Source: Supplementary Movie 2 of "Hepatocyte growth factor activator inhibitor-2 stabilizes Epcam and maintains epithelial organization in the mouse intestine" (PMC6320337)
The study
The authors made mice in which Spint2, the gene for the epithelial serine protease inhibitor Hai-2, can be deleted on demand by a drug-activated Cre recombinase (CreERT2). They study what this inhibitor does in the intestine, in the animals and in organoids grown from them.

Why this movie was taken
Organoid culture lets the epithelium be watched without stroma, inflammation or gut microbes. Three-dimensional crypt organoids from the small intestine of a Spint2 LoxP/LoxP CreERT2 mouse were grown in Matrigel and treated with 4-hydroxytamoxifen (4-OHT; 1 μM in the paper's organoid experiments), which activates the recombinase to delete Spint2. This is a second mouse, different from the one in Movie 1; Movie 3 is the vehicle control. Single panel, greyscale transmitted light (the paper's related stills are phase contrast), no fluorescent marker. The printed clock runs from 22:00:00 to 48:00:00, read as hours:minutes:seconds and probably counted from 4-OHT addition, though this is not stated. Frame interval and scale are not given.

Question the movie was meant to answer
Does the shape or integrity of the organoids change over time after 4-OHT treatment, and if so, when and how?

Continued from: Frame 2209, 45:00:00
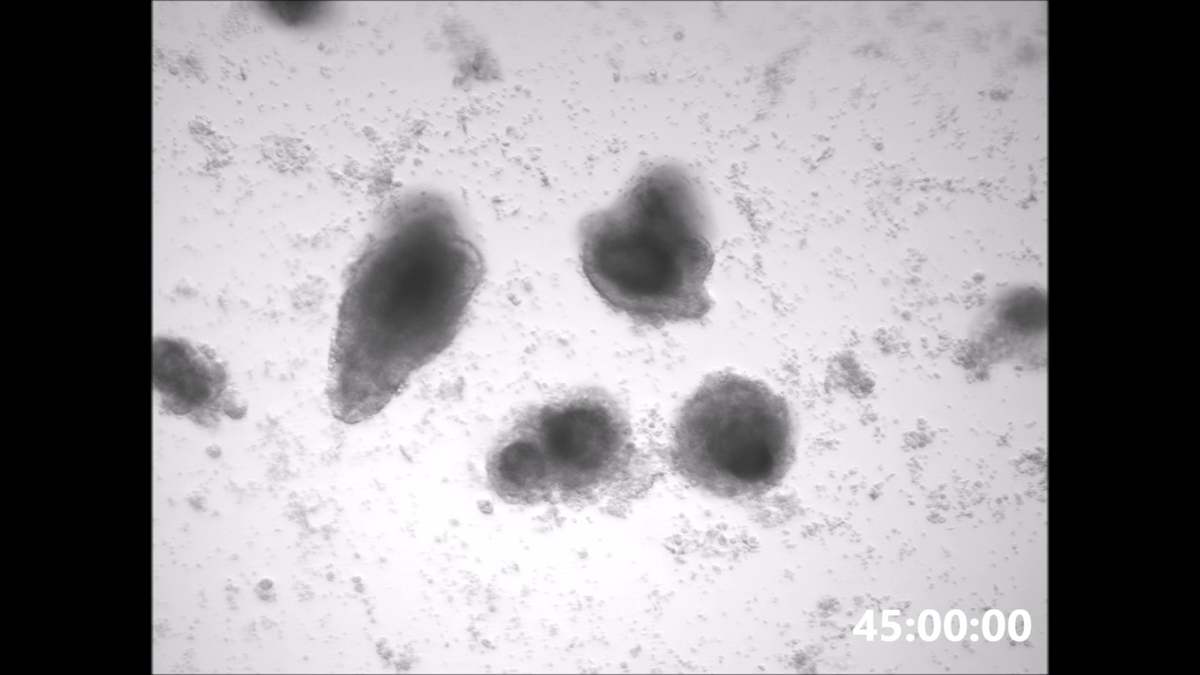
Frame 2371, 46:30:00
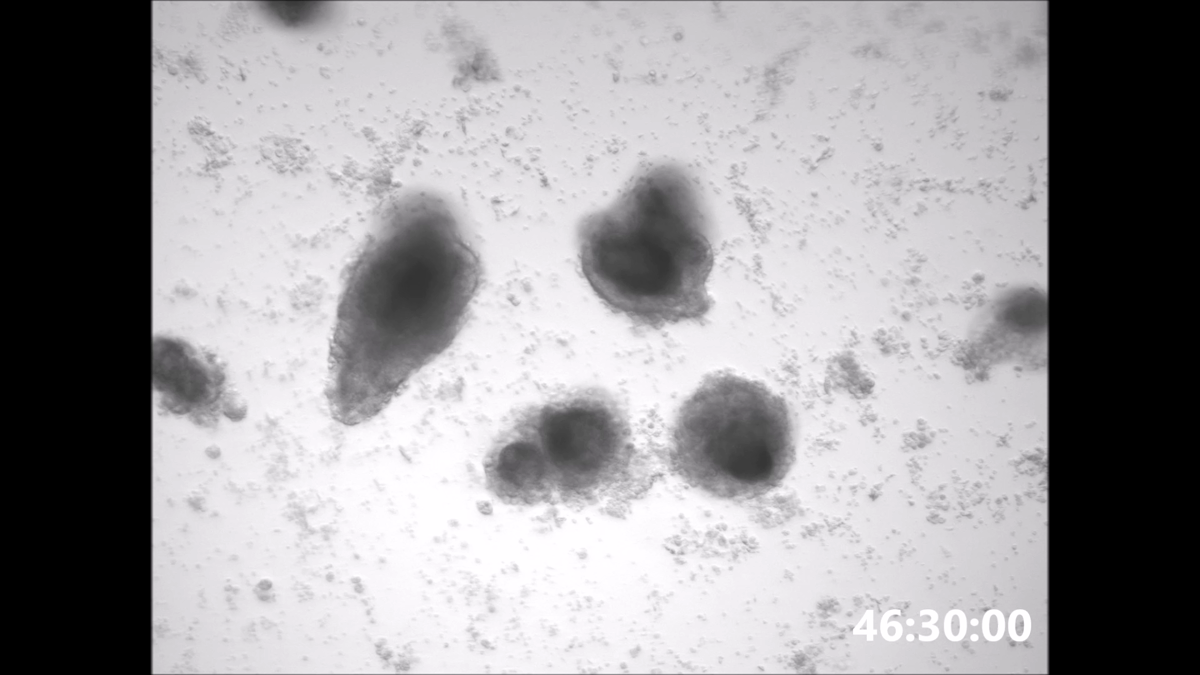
The epithelium continues its slow decline, with no new rupture and no rebuilding. In the organoid that carried the long crypt, the rounded side bud sinks a little further into the body and its pale rim narrows, while the flank below becomes slightly more uneven. This small, gradual change fits a sheet losing cell alignment and tension, perhaps with a slow fluid leak, though slight tilting could contribute. No contents visibly escape.

The upper organoid widens by another 2% or so, much more slowly than before. In the paired organoid, both dark cores keep their density, so the contents are probably neither dispersing nor still accumulating there, although a closed wall can no longer be traced well enough to say that it seals. The upper organoid keeps its pale lower wall, the cobbled one stays dense and rough with its core off-centre, and the bleb on the small edge organoid remains. Matrigel and residual adhesion probably hold these disordered cells in place, so a preserved outline does not imply an intact barrier.

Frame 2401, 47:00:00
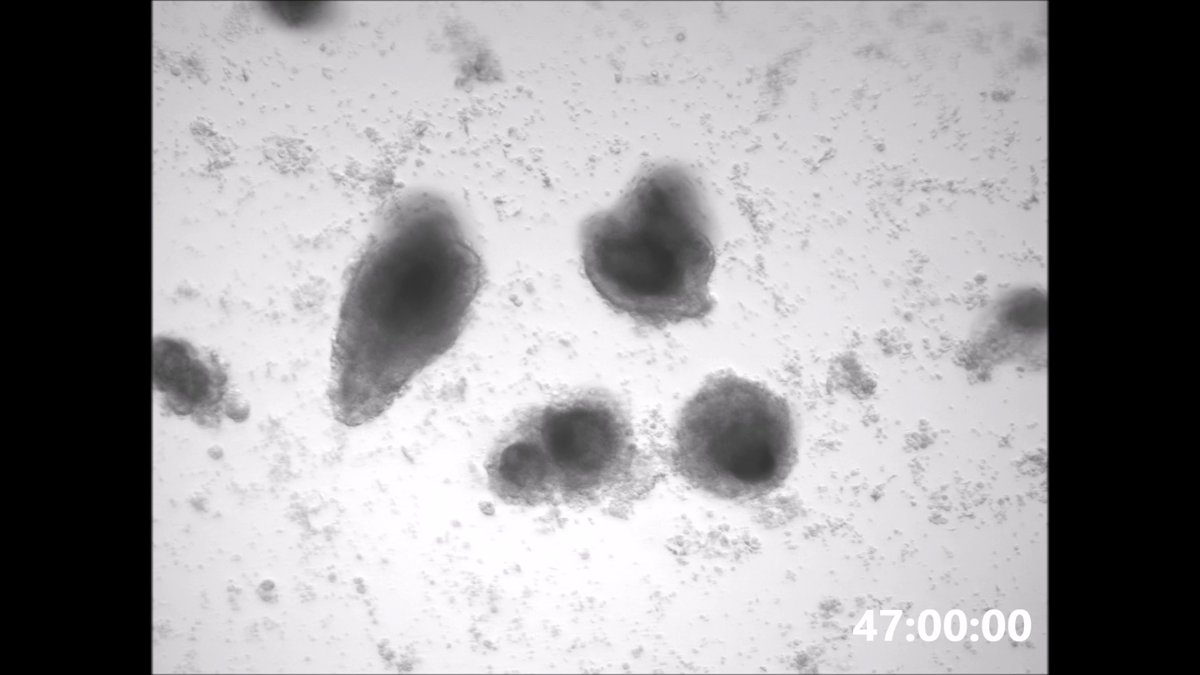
The epithelium shows no clear further change over this half hour. The paired and cobbled organoids keep their rough outer layers around dark cores, the former long crypt stays grainy and closed in outline, and the upper organoid still has its pale lower wall. The clear bleb on the small edge organoid persists. No contents visibly escape and no smooth wall re-forms; the slight displacement is shared by organoids and debris, so it is not tissue movement.

The disordered cells therefore seem to have reached a slow phase, in which residual adhesion and the surrounding Matrigel probably hold them together. Half an hour is too short to expect repair by new cells, and transmitted light cannot show whether the remaining cells are alive or whether the barrier still seals.

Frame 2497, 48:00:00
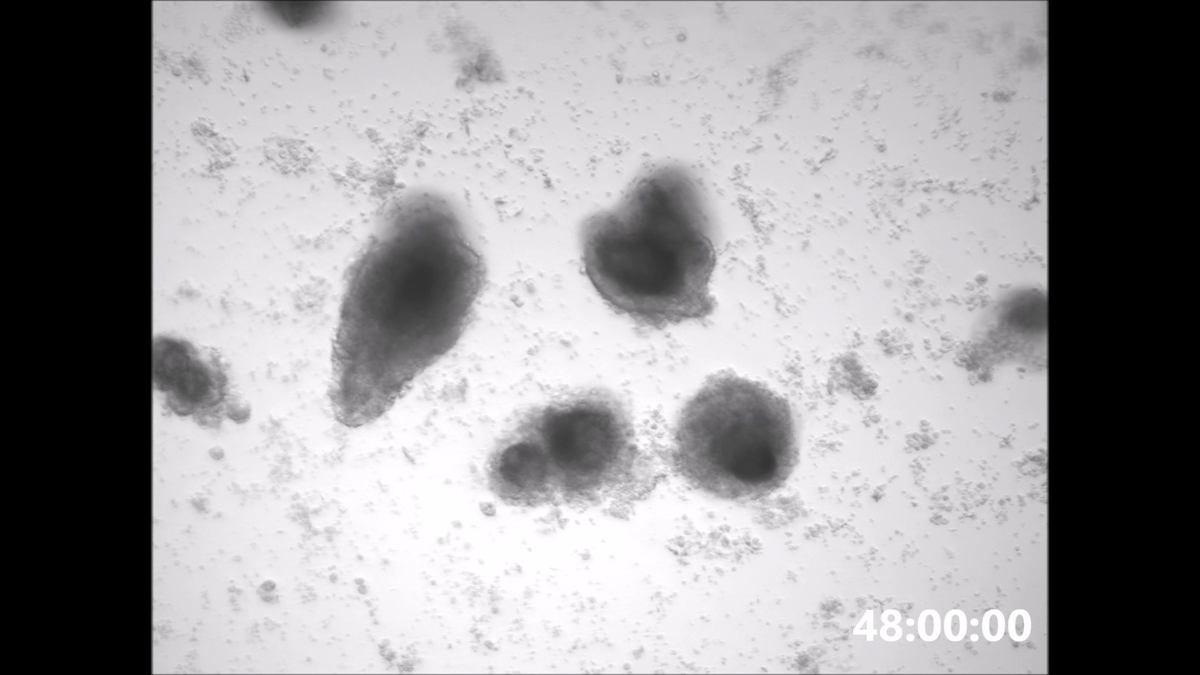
The epithelium ends the movie in the same slow, disordered state, with no clear new change over this last hour. The organoid that carried the long crypt may bulge very slightly further along the flank where its side bud sank, about 1% in area, which is too little to separate wall relaxation from tilting. The paired and cobbled organoids keep their dark cores inside rough outer layers, the upper organoid keeps its pale lower wall, and no smooth epithelium re-forms.

Over the whole record, loss of smooth walls and distinct buds spread unevenly between organoids from about 25 to 45 h, with one abrupt collapse. The vehicle movie separates these two changes in part: there, buds also merge, bodies swell and lumens darken, but the clearly focused organoids keep sharp, smooth rims to 44:15. Ageing or lumen swelling could therefore explain bud merging here, whereas cobbling and core displacement are better candidates for an effect of treatment. Without stroma or microbes, that fits a defect within the epithelium, perhaps cell contacts weakened by proteases freed from Hai-2. Toxicity of 4-OHT or Cre is not excluded, and Spint2 deletion, junction proteins, cell death and barrier leak remain unseen here.

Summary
Small-intestinal organoids are closed epithelial sacs whose walls and crypt-like buds depend on joined, polarised, matrix-anchored cells and on stem-cell renewal. Hai-2 restrains membrane-anchored serine proteases; in other work, matriptase cleaves EpCAM and destabilises claudins (PMC7226414), although blocking that cleavage does not rescue mice lacking Hai-2 (PMC10482385).

At 22:00 most organoids have a pale continuous wall, and the larger ones have distinct buds. From about 25:15 some buds become compact or blunt. Between 26:00 and 28:45 one rounded organoid swells, gains a cobbled surface and collects a clump of rounded bodies outside its wall, probably because its cells are rounding up and leaving; its densest core then drifts toward one pole until about 41 h. Another fails abruptly between about 29:15 and 30:15, when its dark core slides out of a pale sleeve. The paired sacs roughen from about 33:30 to 38:30. The notch beside the long crypt fills slowly from about 28 h; this organoid enlarges by nearly a fifth, mostly between 37:30 and 40:15, and turns grainy from about 38:15–39:00. A large clear bleb appears on a small ragged organoid at 41:30 and persists. By 45:00 the long crypt and most of the upper organoid's buds have blended into their bodies. Little changes from 45:00 to 48:00, and no smooth wall re-forms. Weakened cell contacts could drive this, while Matrigel and residual adhesion keep the disordered cells in place.

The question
Yes, organoid shape and visible epithelial order change over time after 4-OHT. Decline begins at about 25–29 h on the printed clock, spreads unevenly until about 45 h and does not reverse. Compare 22:00 (smooth walls, distinct buds) with 28:45 (first cobbling), 38:30 (paired sacs rough, one organoid collapsed) and 45:00–48:00 (buds merged).

The movie answers the question partly. In the vehicle movie (22:00–44:15), buds also merge, bodies swell by 14–21% at peak and lumens darken, so those changes cannot be credited to 4-OHT. The clearly focused vehicle organoids keep smooth, sharp rims, although one is ragged from the start; surface cobbling and core displacement are the changes that set the treated organoids apart, and they also occur in the other 4-OHT mouse (Movie 1). Few organoids are in view, 4-OHT and Cre toxicity need their own control, and barrier leak, cell death and Spint2 deletion are not visible. The clock's zero point is also assumed.

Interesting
1. Rounded organoids roughen before the two large budded ones. Crypt-rich epithelium may resist longer, or recombination and 4-OHT access may differ. Confidence is low, with so few organoids. Tracking many organoids carrying a Cre reporter, with Hai-2 staining at fixed times, would test this.

2. The notch beside the long crypt fills hours before its wall turns grainy (largely filled by 32:00, then about 38:15–39:00). Because vehicle organoids also merge buds while staying smooth, the two may be separate processes: ordinary lumen swelling, and a later loss of cell alignment. Confidence is moderate for the order and low for the cause. Membrane and myosin reporters in confocal stacks of treated and vehicle organoids, with laser cuts to measure tension, would test this.

3. One organoid displaces its core within an hour, while the cobbled one shifts its core to one pole over more than ten hours; Movie 1 shows similar one-sided cores with loosened cells opposite. Both may be one process, in which loosened cells gather on one side of the contents, at speeds set by lumen pressure, contraction or matrix anchorage. In other work, EpCAM-deficient intestinal epithelium shows excess actomyosin contractility (PMC7912093), which could help drive it. Confidence is high that both displacements occur and low for the mechanism. Adding fluorescent dextran and a death dye, then varying Matrigel stiffness or inhibiting ROCK, would test this; a protease inhibitor would show whether both need protease activity.

